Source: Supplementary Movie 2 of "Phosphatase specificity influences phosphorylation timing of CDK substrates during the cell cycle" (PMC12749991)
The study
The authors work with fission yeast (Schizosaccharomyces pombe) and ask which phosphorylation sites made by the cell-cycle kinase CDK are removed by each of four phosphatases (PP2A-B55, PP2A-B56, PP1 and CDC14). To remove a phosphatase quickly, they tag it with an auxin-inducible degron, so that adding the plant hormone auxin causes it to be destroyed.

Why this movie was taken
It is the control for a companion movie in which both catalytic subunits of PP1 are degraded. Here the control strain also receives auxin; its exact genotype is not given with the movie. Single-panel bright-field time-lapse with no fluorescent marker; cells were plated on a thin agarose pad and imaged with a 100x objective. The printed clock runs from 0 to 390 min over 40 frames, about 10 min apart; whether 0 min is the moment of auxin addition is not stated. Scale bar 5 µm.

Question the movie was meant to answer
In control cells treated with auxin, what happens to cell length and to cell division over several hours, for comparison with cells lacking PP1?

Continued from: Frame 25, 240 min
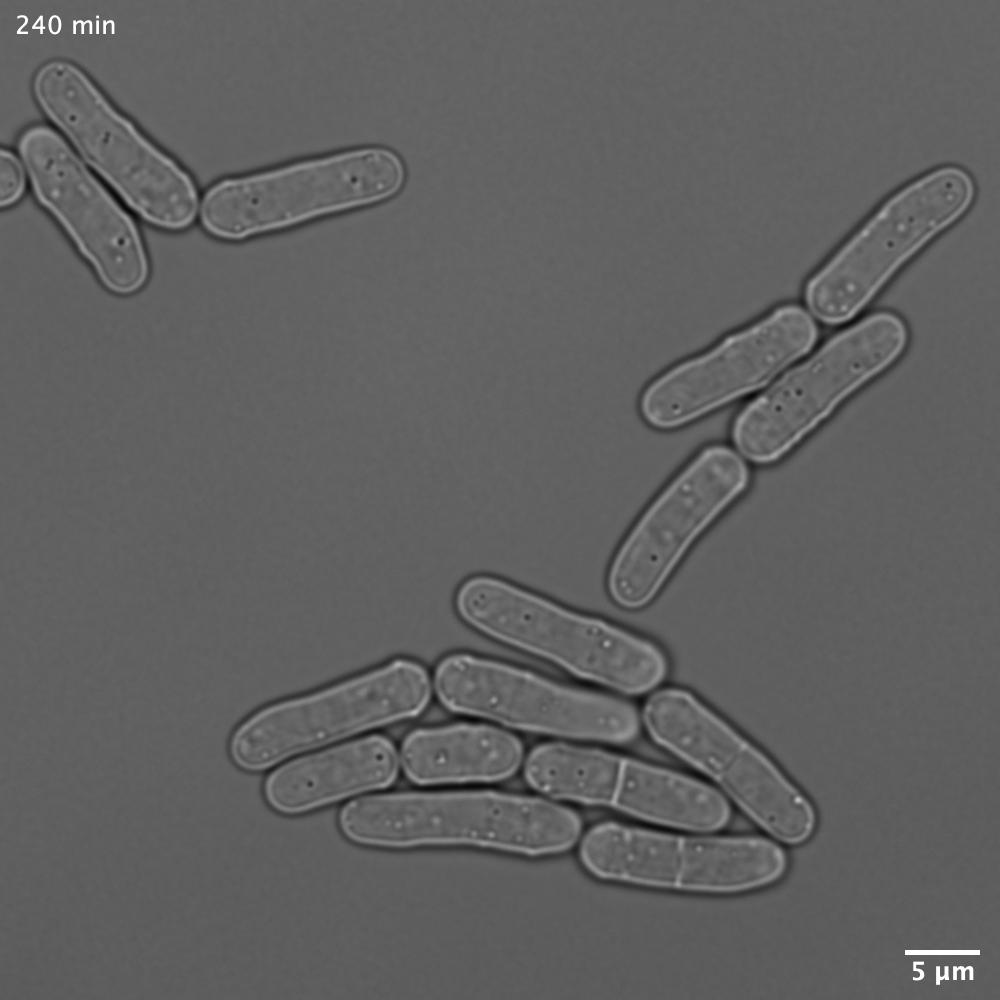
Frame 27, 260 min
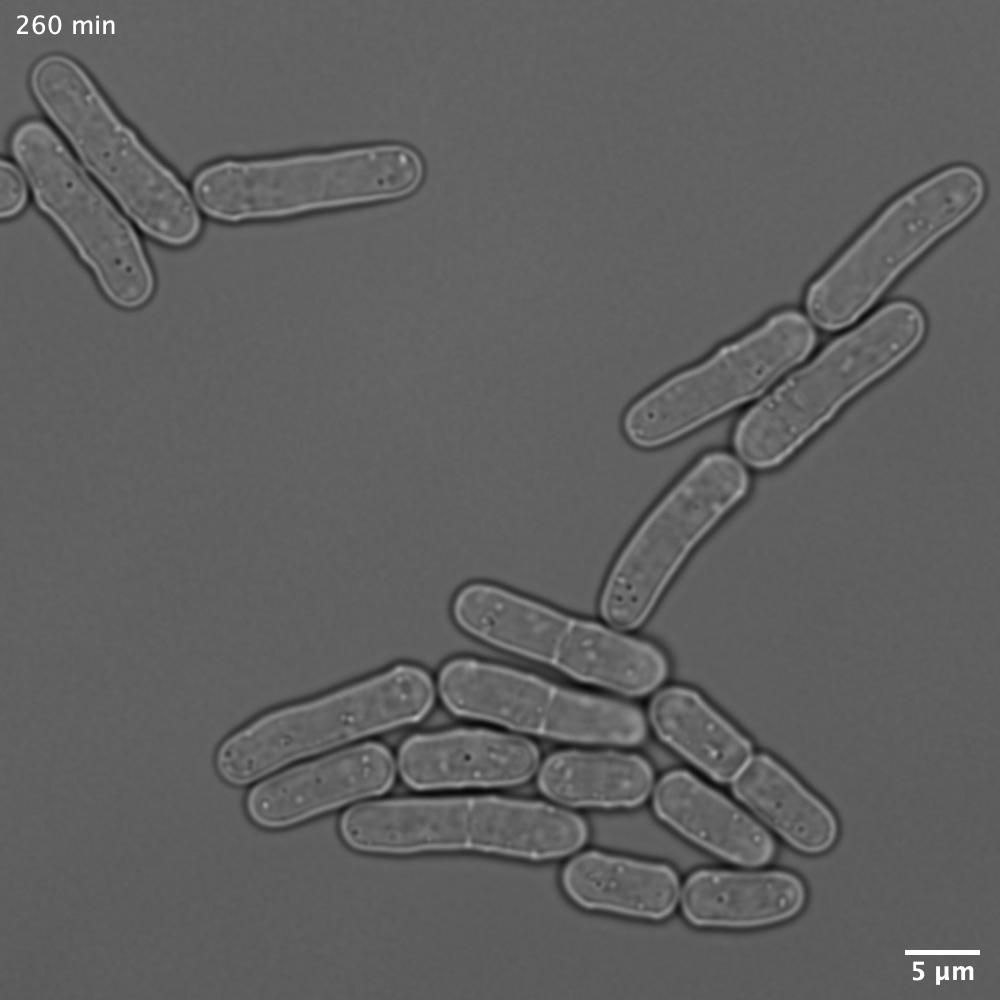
The second division wave moves on, with cells leaving septation as others enter it. Two septated cells complete separation and a third is splitting at a tight, still bright junction, so about twenty bodies are present. Each takes roughly 20 min from first septum to splitting, as in the previous cycle, giving daughters of about 7.5-9 µm.

Three more cells in the lower group have clear thin septa by 260 min, after holding near 14-16.5 µm. They include the 16 µm exception, which septates about 20 min after its sister, so its division was late relative to its sister rather than blocked. Its septum still sits close to midcell, probably because the nucleus and the anillin-like protein Mid1 set the ring position.

The daughters freed at 240 min already elongate by about 1-1.3 µm. The two outlying groups and one lower-group cell, now about 14-15.5 µm, keep growing without clear septa and probably divide next. Auxin-treated control cells therefore still exit cytokinesis on schedule.

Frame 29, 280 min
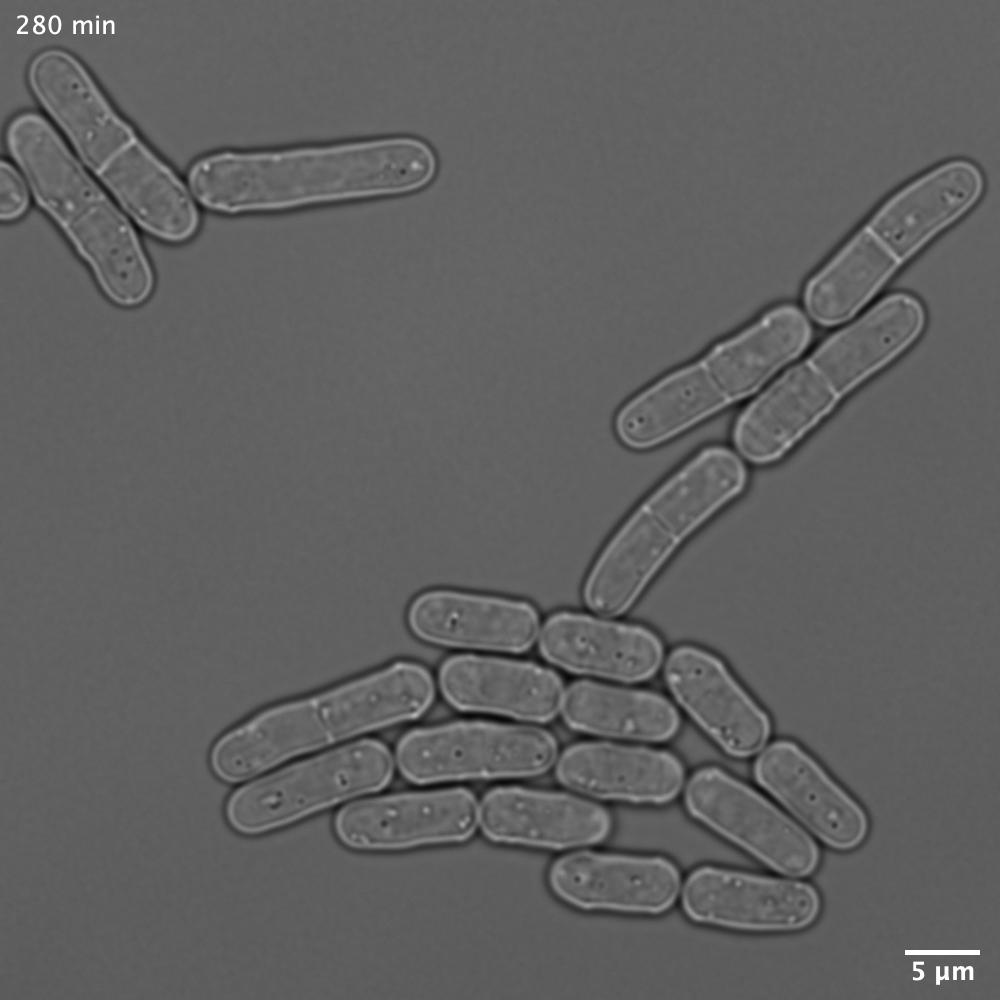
The second division wave is now almost complete. Fourteen of the fifteen largely visible cells have septated or already divided, giving about 23 bodies. The three cells septated at 260 min carry sharp partitions at 270 min and split by 280 min into daughters of about 8-9.5 µm, repeating the roughly 20-min schedule.

Cousins in the four-cell outlying chain enter cytokinesis nearly together. One septates at 270 min and the others by 280 min, at about 14-15.5 µm with little further elongation. Two cells of the other outlying group and the last long cell of the lower group also septate. The remaining long cell keeps extending, from about 15 to 16.5 µm, and may be a late divider.

The chain descends from the original solitary cell, so its septum-to-septum interval has lengthened from 110-120 to roughly 150-160 min. This probably reflects normal variation or pad conditions, but a mild auxin effect cannot be excluded without untreated cells. Earlier daughters have meanwhile resumed tip growth, gaining about 1 µm.

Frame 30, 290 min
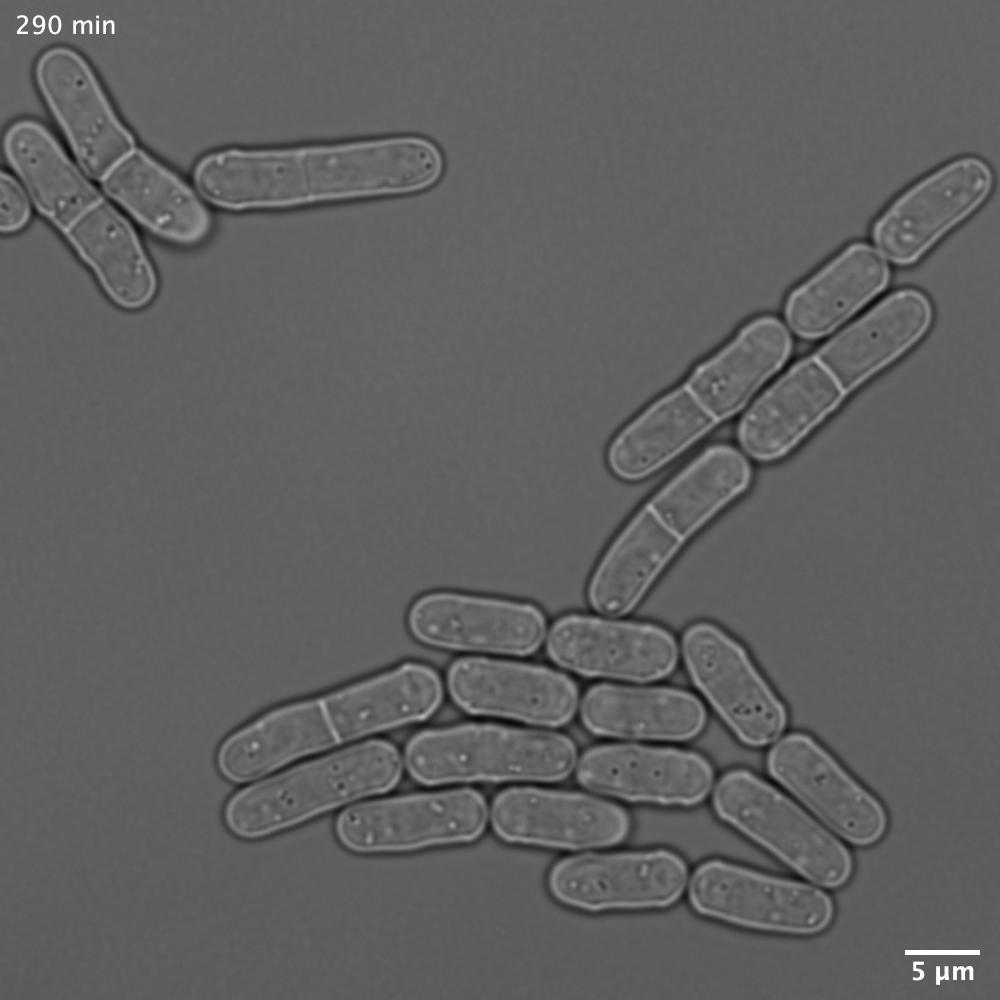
The last largely visible cell of its generation enters cytokinesis, so all fifteen have now septated or divided in the second wave. This late divider, long at about 16.5 µm, gains almost no length before a faint, new septum appears, so it was delayed rather than arrested. The septum lies slightly off centre, probably because the ring was positioned by a nucleus that was not exactly central.

In the outlying chain, the cell that septated first has split into daughters of about 8-9.5 µm, again about 20 min after its septum appeared, giving about 24 bodies. Its three cousins and the other earlier septated cells have sharper partitions as septum wall matures. One of these cells now bends strongly at its junction, so its surrounding wall has probably begun to yield under turgor.

The unseptated lower-group cells keep growing by about 0.3-0.7 µm, with the longest near 12.5 µm, and their extension spreads the group apart. Auxin-treated cells are thus starting a third growth phase.

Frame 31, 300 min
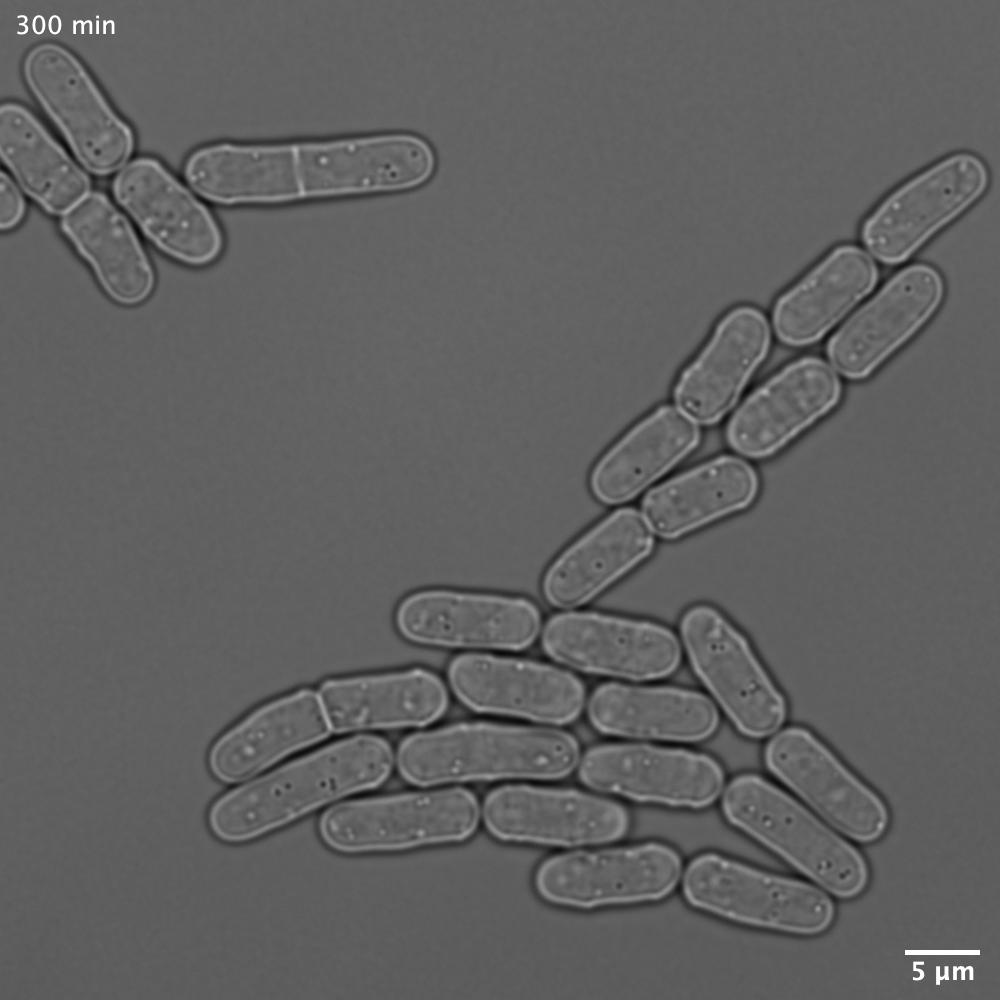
Septum digestion now overtakes septum building, and most remaining second-wave cells become free daughters. All three septated cousins in the outlying chain have split within about 20 min of their first septum, so the four cells of this chain have become eight daughters, the newest about 8.5-9.5 µm long. In the other group, the cell bending at its junction has come apart, supporting the idea of a yielding wall. Its neighbour is now hinged at a tight, bright junction, bringing the count to about 29 bodies if that pair is included.

Two cells lag. The lower-group cell septated at 280 min is kinked but still joined, probably with its edge wall partly torn. The late divider's faint septum has become a sharp partition, still off centre at roughly 45:55, so its daughters will probably differ in size.

The other lower-group cells add about 0.5 µm, the longest reaching about 13 µm without a septum. Cytokinesis under auxin therefore still runs to completion at the earlier pace.

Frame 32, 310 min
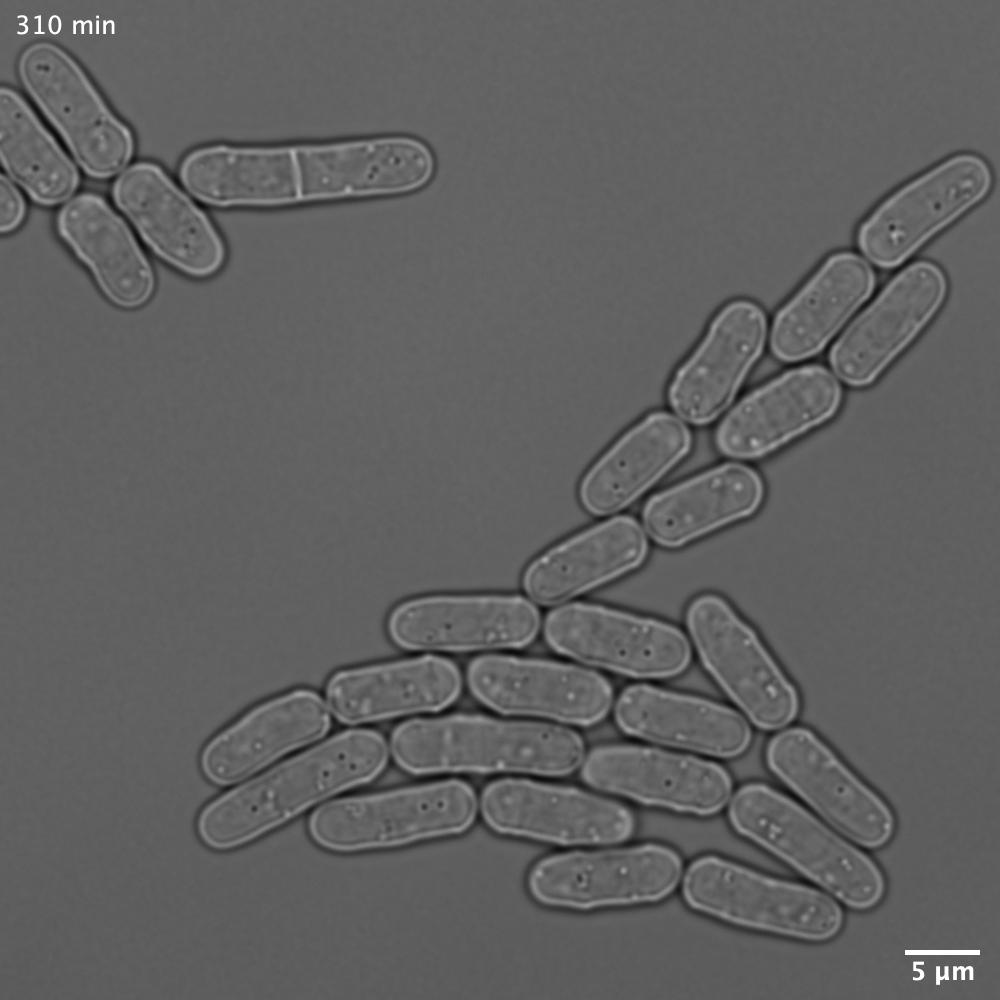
Septum digestion releases the lagging pairs, leaving only the late divider in cytokinesis among the visible cells. The kinked lower-group cell has split into daughters of about 9-9.5 µm, roughly 30 min after its septum appeared rather than the usual 20, perhaps because its edge wall tore slowly or its neighbours confined it. The hinged pair in the other group has also parted. The late divider remains near 16.5-17 µm with a sharp septum, still unsplit 20 min after it first appeared. There are now about 30 bodies.

The eight lower-group cells of the previous generation have thus become sixteen daughters. The earlier-born ones mostly add about 0.3-0.7 µm; the longest reaches about 13.5 µm. One neighbour of about 13 µm shows a faint cross-band, well off centre, which could be an old division scar or cytoplasmic structure rather than a septum. In the chain, the new daughters' ends round out, probably under turgor, as elongation begins. With auxin, separation continues to lead back into tip growth.

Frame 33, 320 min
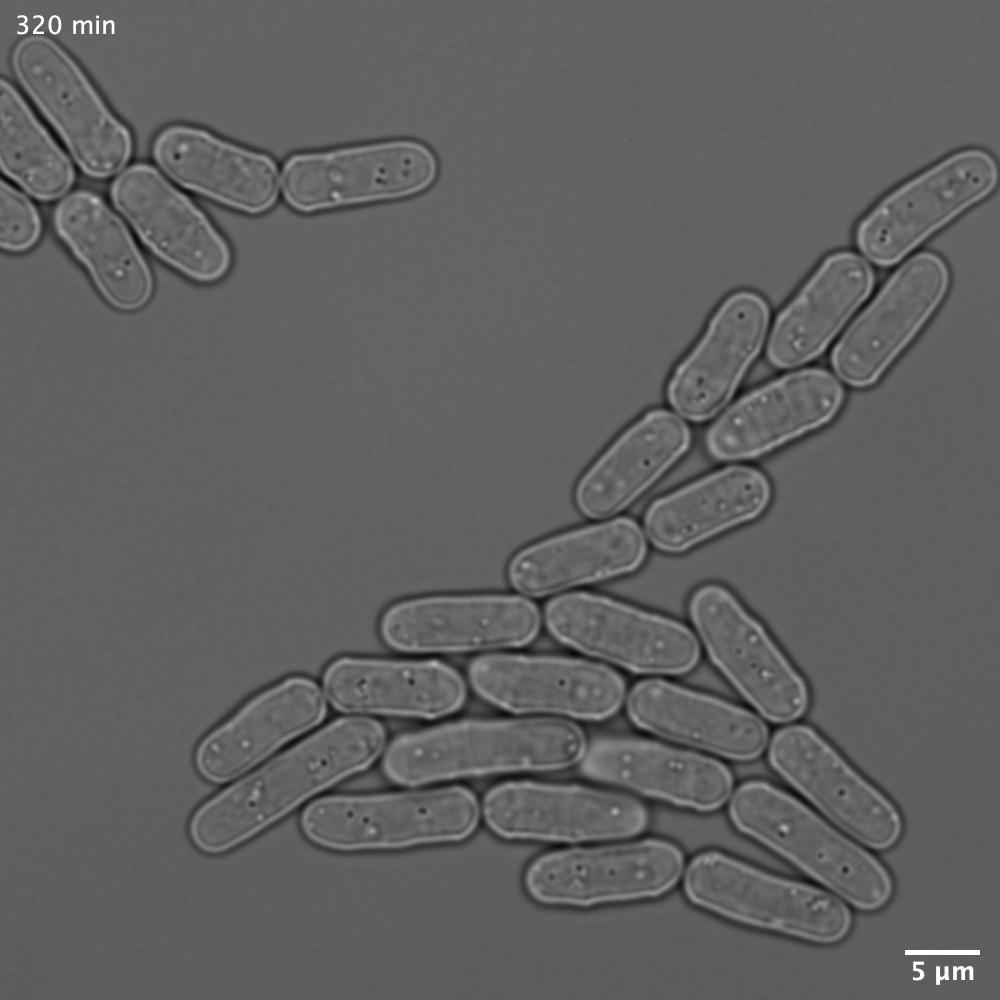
The late divider completes cytokinesis, so all fifteen followed cells have finished the second division wave under auxin, leaving about 31 bodies. Its off-centre septum has split and the daughters hinge at their junction, about 30 min after the septum appeared. They measure about 9 and 10.4 µm, the unequal sizes predicted from its position. Under size control, the longer daughter should probably divide first.

The other cells are in interphase tip growth, mostly gaining about 0.4-0.9 µm, with no clear septum. The longest reaches about 14.5 µm, within the division range, so it may soon open a third wave. The neighbour with the faint cross-band grows to about 13.5 µm. That band has not sharpened into a partition, which argues against a septum.

This neighbour's growth also presses it against its end-to-end companion, whose near tip is now blurred, probably tilted out of focus as the crowded cells begin to overlap.

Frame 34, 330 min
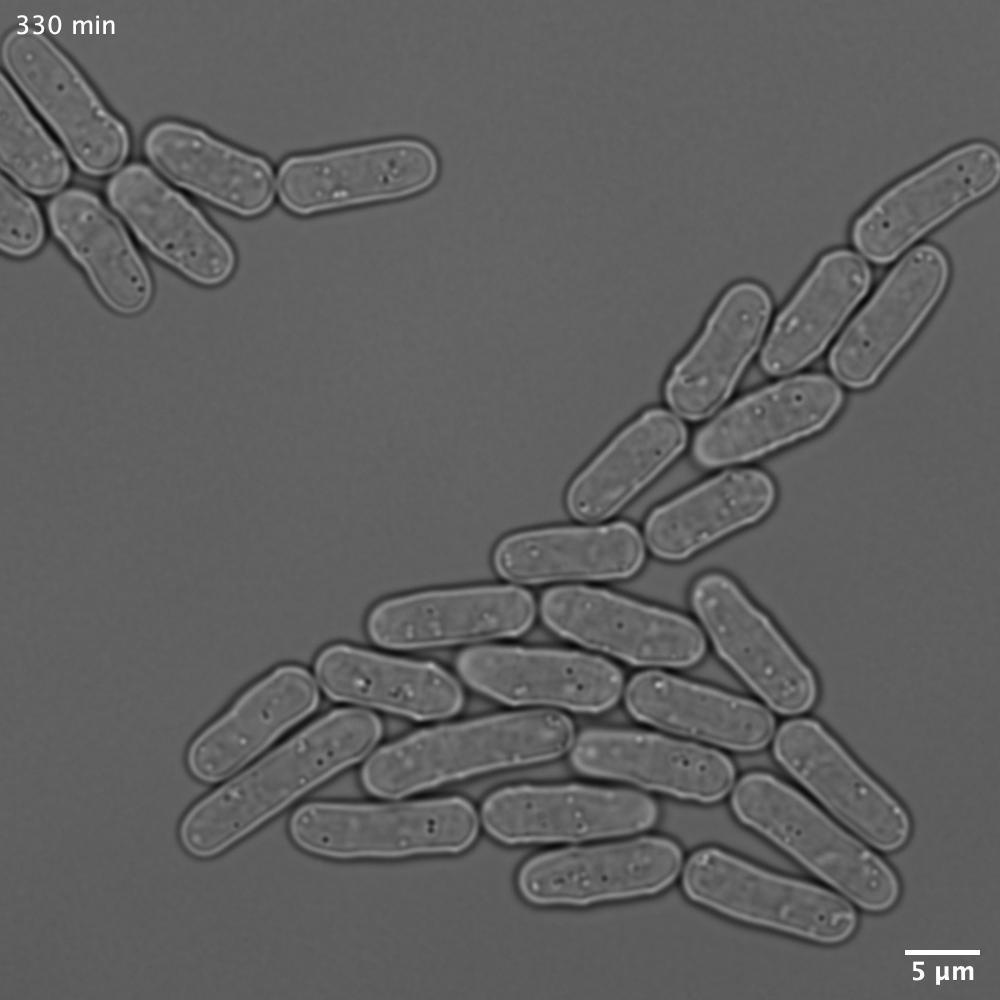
The colony stays in G2-like tip growth: all 31 bodies persist and no cell shows a septum, while most visible cells add about 0.4-0.8 µm. The longest lower-group cell reaches about 15-15.5 µm and is still elongating, so it has probably not yet shut down its tips for mitosis. If it descends from the cell that septated at 220 min, as seems likely, only about 110 min have passed since that septum, so its own is not overdue.

The neighbour with the faint cross-band extends to about 14.5 µm and the band is gone, confirming that it was not a septum. I suggested these crowded cells were starting to overlap, but the companion's blurred tip is sharp again, so the pair has slid back into one layer.

In two end-to-end lower-group pairs the junction barely moves while the outer tips advance. This shows that both sisters extend, but not from which end, since sisters growing equally at their new ends would push apart around a fixed junction too. Both daughters of the late divider have begun elongating, with their size difference retained.

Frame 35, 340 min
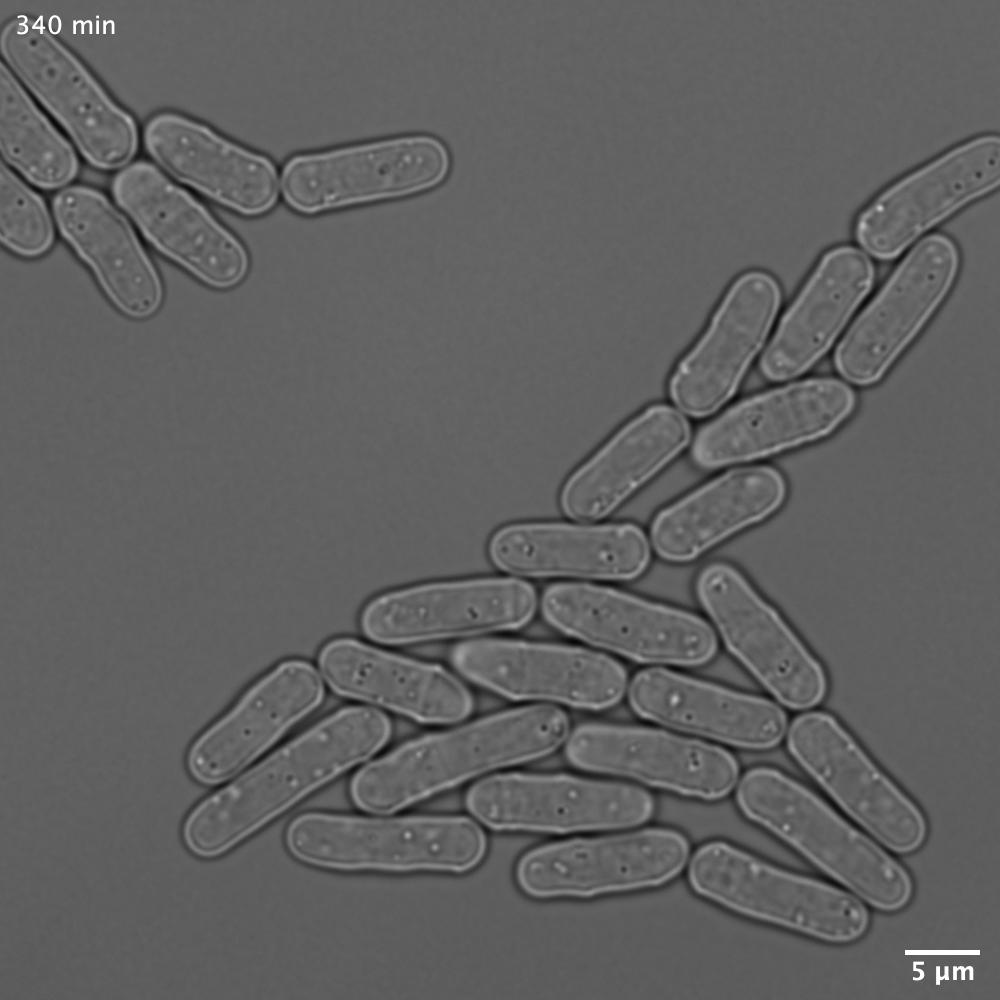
The colony remains in interphase tip growth: all 31 cell bodies persist, none shows a midcell septum, and most visible cells add another 0.4-0.8 µm. The longest lower-group cell reaches about 16 µm and is still elongating, so it has probably not long been in mitosis, if at all. This is near the top of the 14-16.5 µm range where earlier septa appeared, and about 120 min after its presumed birth septum, so neither its size nor its timing suggests arrest. The neighbour that lost its cross-band reaches about 15.3 µm, also without a partition.

Faint cross-bands are visible in several shorter lower-group cells, but well off centre. One, in a cell of about 12 µm, lies only 1-2 µm from the end facing its probable sister. It is more likely a birth scar marking the edge of the septum-derived end than a new septum, and its position suggests that this end has grown little. Auxin still permits steady growth, but the third division wave has not visibly begun.

